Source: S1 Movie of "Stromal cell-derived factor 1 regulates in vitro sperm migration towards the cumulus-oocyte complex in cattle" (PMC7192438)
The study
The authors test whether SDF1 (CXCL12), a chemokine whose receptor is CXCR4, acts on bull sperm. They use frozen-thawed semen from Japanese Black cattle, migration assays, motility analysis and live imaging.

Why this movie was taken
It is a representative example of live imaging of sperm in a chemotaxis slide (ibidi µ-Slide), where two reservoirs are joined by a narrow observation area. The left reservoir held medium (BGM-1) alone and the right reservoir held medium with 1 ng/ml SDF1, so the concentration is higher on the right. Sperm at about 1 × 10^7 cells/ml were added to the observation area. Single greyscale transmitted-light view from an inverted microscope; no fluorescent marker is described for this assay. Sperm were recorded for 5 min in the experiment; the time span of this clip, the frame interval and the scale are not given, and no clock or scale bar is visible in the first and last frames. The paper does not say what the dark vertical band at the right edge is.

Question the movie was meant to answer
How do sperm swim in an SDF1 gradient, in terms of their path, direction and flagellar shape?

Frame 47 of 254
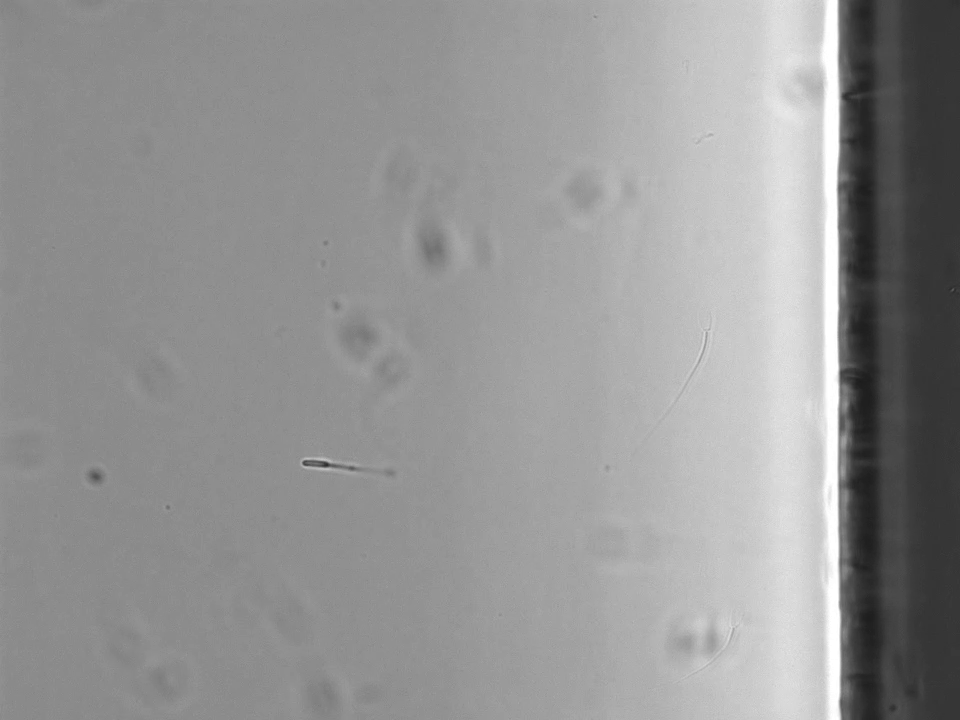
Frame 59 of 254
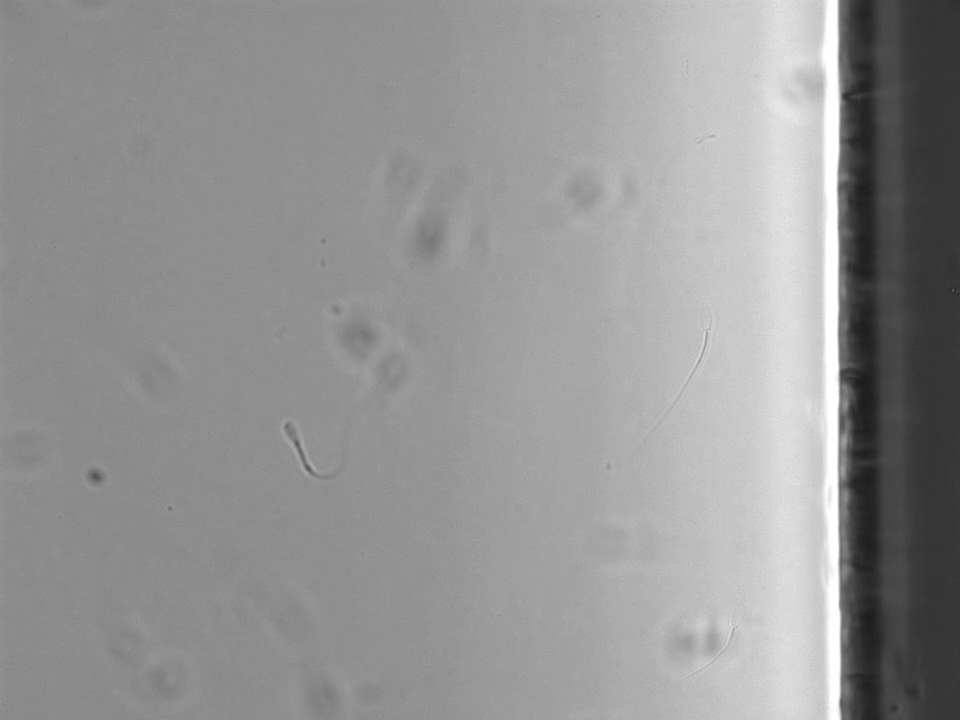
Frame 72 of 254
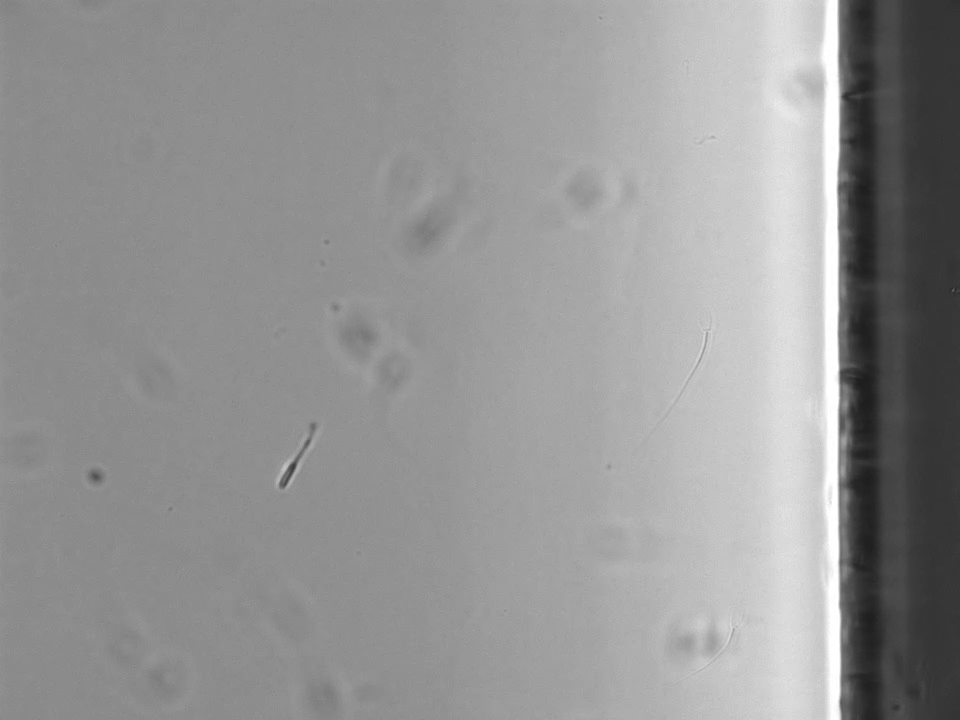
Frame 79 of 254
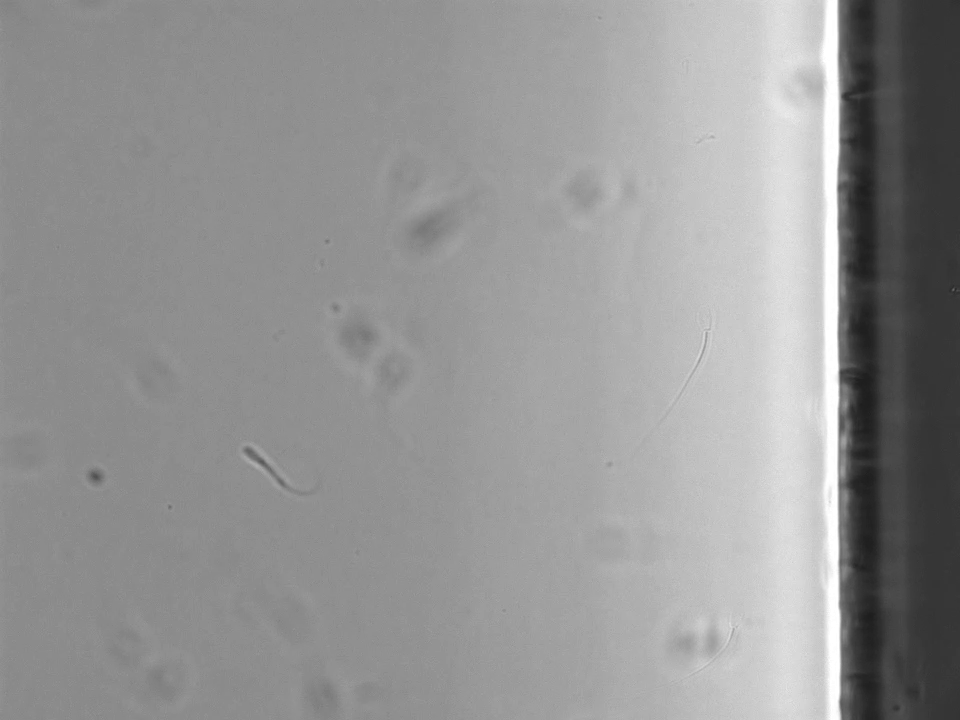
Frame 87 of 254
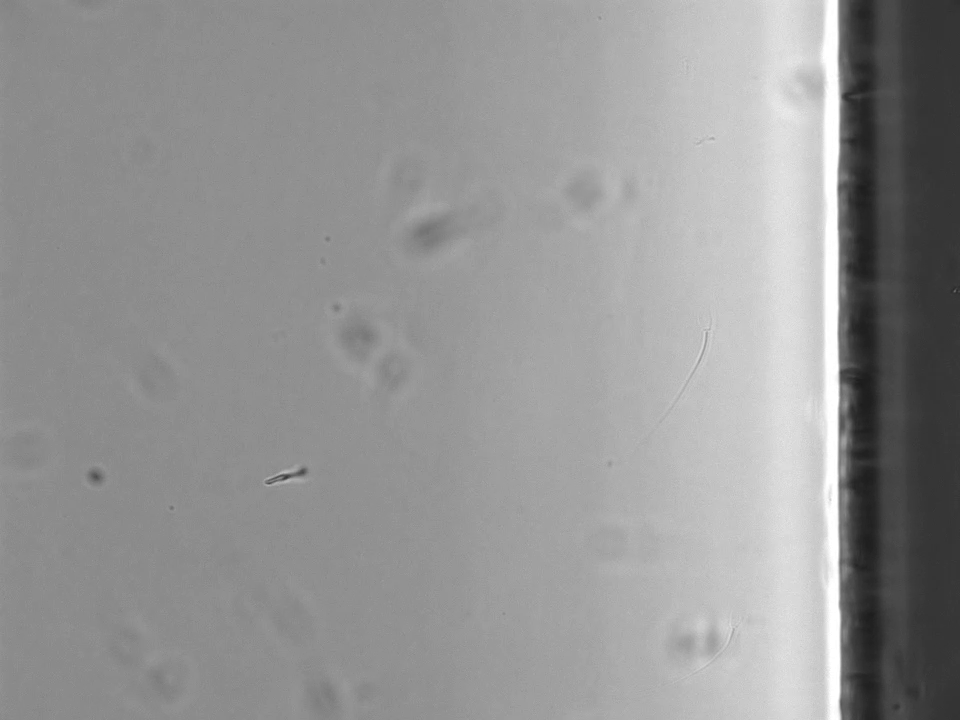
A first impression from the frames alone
The large-scale track bends mostly in the same rotational sense as the early gyration, so the turn toward SDF1 may be residual chirality. Seen: the cell's mean course runs away from SDF1 (to about 79), then across the gradient (98-119), then toward SDF1 (119-151), then obliquely up and back across it (160-209). Taken in order this is one wide anticlockwise arc, and the notes describe the early head gyration as anticlockwise too. Known: sperm swimming near a surface with an asymmetric beat often circle with a fixed handedness. Inference: loosening of a chiral gyration into a wide arc would bring the cell round to face SDF1 with no gradient sensing. The late course is straighter, which either attraction or further loss of curvature would explain. Aliasing may hide the true sense of the early gyration, and the brief bend at 209-219 goes the other way.

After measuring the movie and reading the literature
One sperm's turn curves steadily one way
In the movie offered as an example of a bull sperm turning towards an attractant, the one trackable cell curves almost steadily anticlockwise through more than half a circle and then swims straight, but the suggested cause, leftover spin from its early gyration, was not borne out when measured, and the role of the attractant cannot be tested.

The decisive test cannot be run: whether SDF1 caused this turn needs turning sense in many cells with SDF1 right, left and absent, and the paper has one movie with one trackable swimming cell. The one test of mechanism possible inside the movie came out against the first reader's idea. In 11 windows, the polarity of the fast head rotation does not predict how the course turns (Spearman 0.05). In frames 17-47, where the head seems to make about seven anticlockwise turns, the course turns only 0-28 degrees.

The observation itself is real for this cell (1 of 1). Its mean course turns 230-247 degrees anticlockwise on screen between frames 47 and 225, with two trackers and three smoothing widths. It heads first away from SDF1, then across the gradient, then towards it. The arc ends near frame 165; frames 166-208 are straight, 30-43 degrees off the gradient axis, and a slight clockwise bend follows. Chance is not excluded: p is 0.016-0.062 if successive turns are independent, and sperm directions are not (PMC3297605).

Three further results count against a fixed handedness. A defocused neighbour rotates clockwise, about 200 degrees over frames 1-96 by eye, although it may lie at another depth. The head shows broad and edge-on faces throughout, which suggests rolling, and frequent rolling averages out beat asymmetry in bull sperm (PMC8387022). And the apparent early rotation may be aliased: the paper's beat-cross frequency of 12-13 Hz is near half my estimated frame rate.

Visible length and speed rise together as curvature falls. I infer that the cell is first tilted and later lies flat, which would exaggerate the early curvature. A gradual reorientation needing no gradient sensing is my preferred reading (about 40%), ahead of an SDF1-evoked turn (30%), chance wandering (20%) and leftover gyration as first proposed (10%). These are judgements, not measurements.

The paper shows this turn in Fig 4B and counts turns in Fig 4C, including 6-9% without a gradient, and I found no turning sense reported. The keys of Fig 4C and S3 Fig contradict their legends on left and right. Curved paths from asymmetric beats, and unprompted changes of path, are already known in bull and mouse sperm. What remains is a caution about one example: its turn keeps one sense before and after the cell faces away, cause unknown.

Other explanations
1) SDF1-evoked turn by Ca2+-linked asymmetric bends, the authors' reading (about 30%). For: the cell ends up towards SDF1 and straightens; Fig 4C has about 25% turns among sperm reaching the right side against 6-9% in the other three groups (key as drawn). Against: the movie was chosen as a turn; turns also occur without a gradient (6-9%); the straight run at 166-208 is 30-43 deg off the gradient axis. Not tested here.
2) Chance wandering with no handedness (about 20%). For: one cell; p 0.016-0.062 with independence assumed, so really weaker; late reversal; neighbour rotates clockwise. Against: over 230 deg with little reversal.
3) Residual chirality of the early gyration, exactly as the first reader put it (about 10%). For: same apparent sense. Against: no correlation, 17-47, possible aliasing.
A projection effect of 3D tilt probably exaggerates the early curvature under any reading, but does not explain the wide arc at 101-165, traced while the cell is longer and faster in the image. Stage drift or tracker error: excluded in practice; debris and band stay fixed and two trackers agree within 3 deg for the net turn.

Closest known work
Nearest: PMC8387022 (passages opened): bull sperm with asymmetric beats circle when not rolling, go straight when rolling, and infrequent rolling flips the sense. Same: species, curvature from asymmetry, circular-to-progressive change. Differs: no SDF1; circling there goes with absent rolling, whereas head faces keep changing here. Left as new: only that the authors' one example turn in an SDF1 gradient keeps one sense before and after facing away, in 1 cell.
Others: PMC4354980 (opened, 15), mouse: right-cheek cells circle anticlockwise and left-cheek clockwise (more than 50 cells), and spontaneous trajectory changes; other species, no gradient. PMC4031982 (opened, 25): beat chirality, weaker in bull, gives sideways drift in flow. PMC3233563 (opened, 26): human sperm turn after progesterone release; spontaneous turns may be gradual. PMC3297605 (opened, 35): human sperm directions are correlated for seconds, so independence tests mislead. PMC6199306 (opened, 19): bovine beat about 24-26 Hz in two example cells. PMC4667638 (abstract only, 9): slither mode of bull sperm at a surface.

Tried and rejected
Course turn against head-rotation polarity: no relation (Spearman 0.05, p 0.89, 11 windows), so the gyration-to-arc link is not supported. My earlier statement that rotational bias is present early and gone after frame 119 is weakened by the uneven 20-frame values. Using repeated frames to resolve aliasing did not settle it. No clean rolling/non-rolling switch: edge-like head fraction is 0.65-1.0 before frame 118 and about 0.58 after, no stable period. Tight early curvature as real circling: not separable from 3D tilt. The automatic neighbour fit fails after about frame 71; later frames judged by eye only. No physical scale applied; frame rate only estimated.

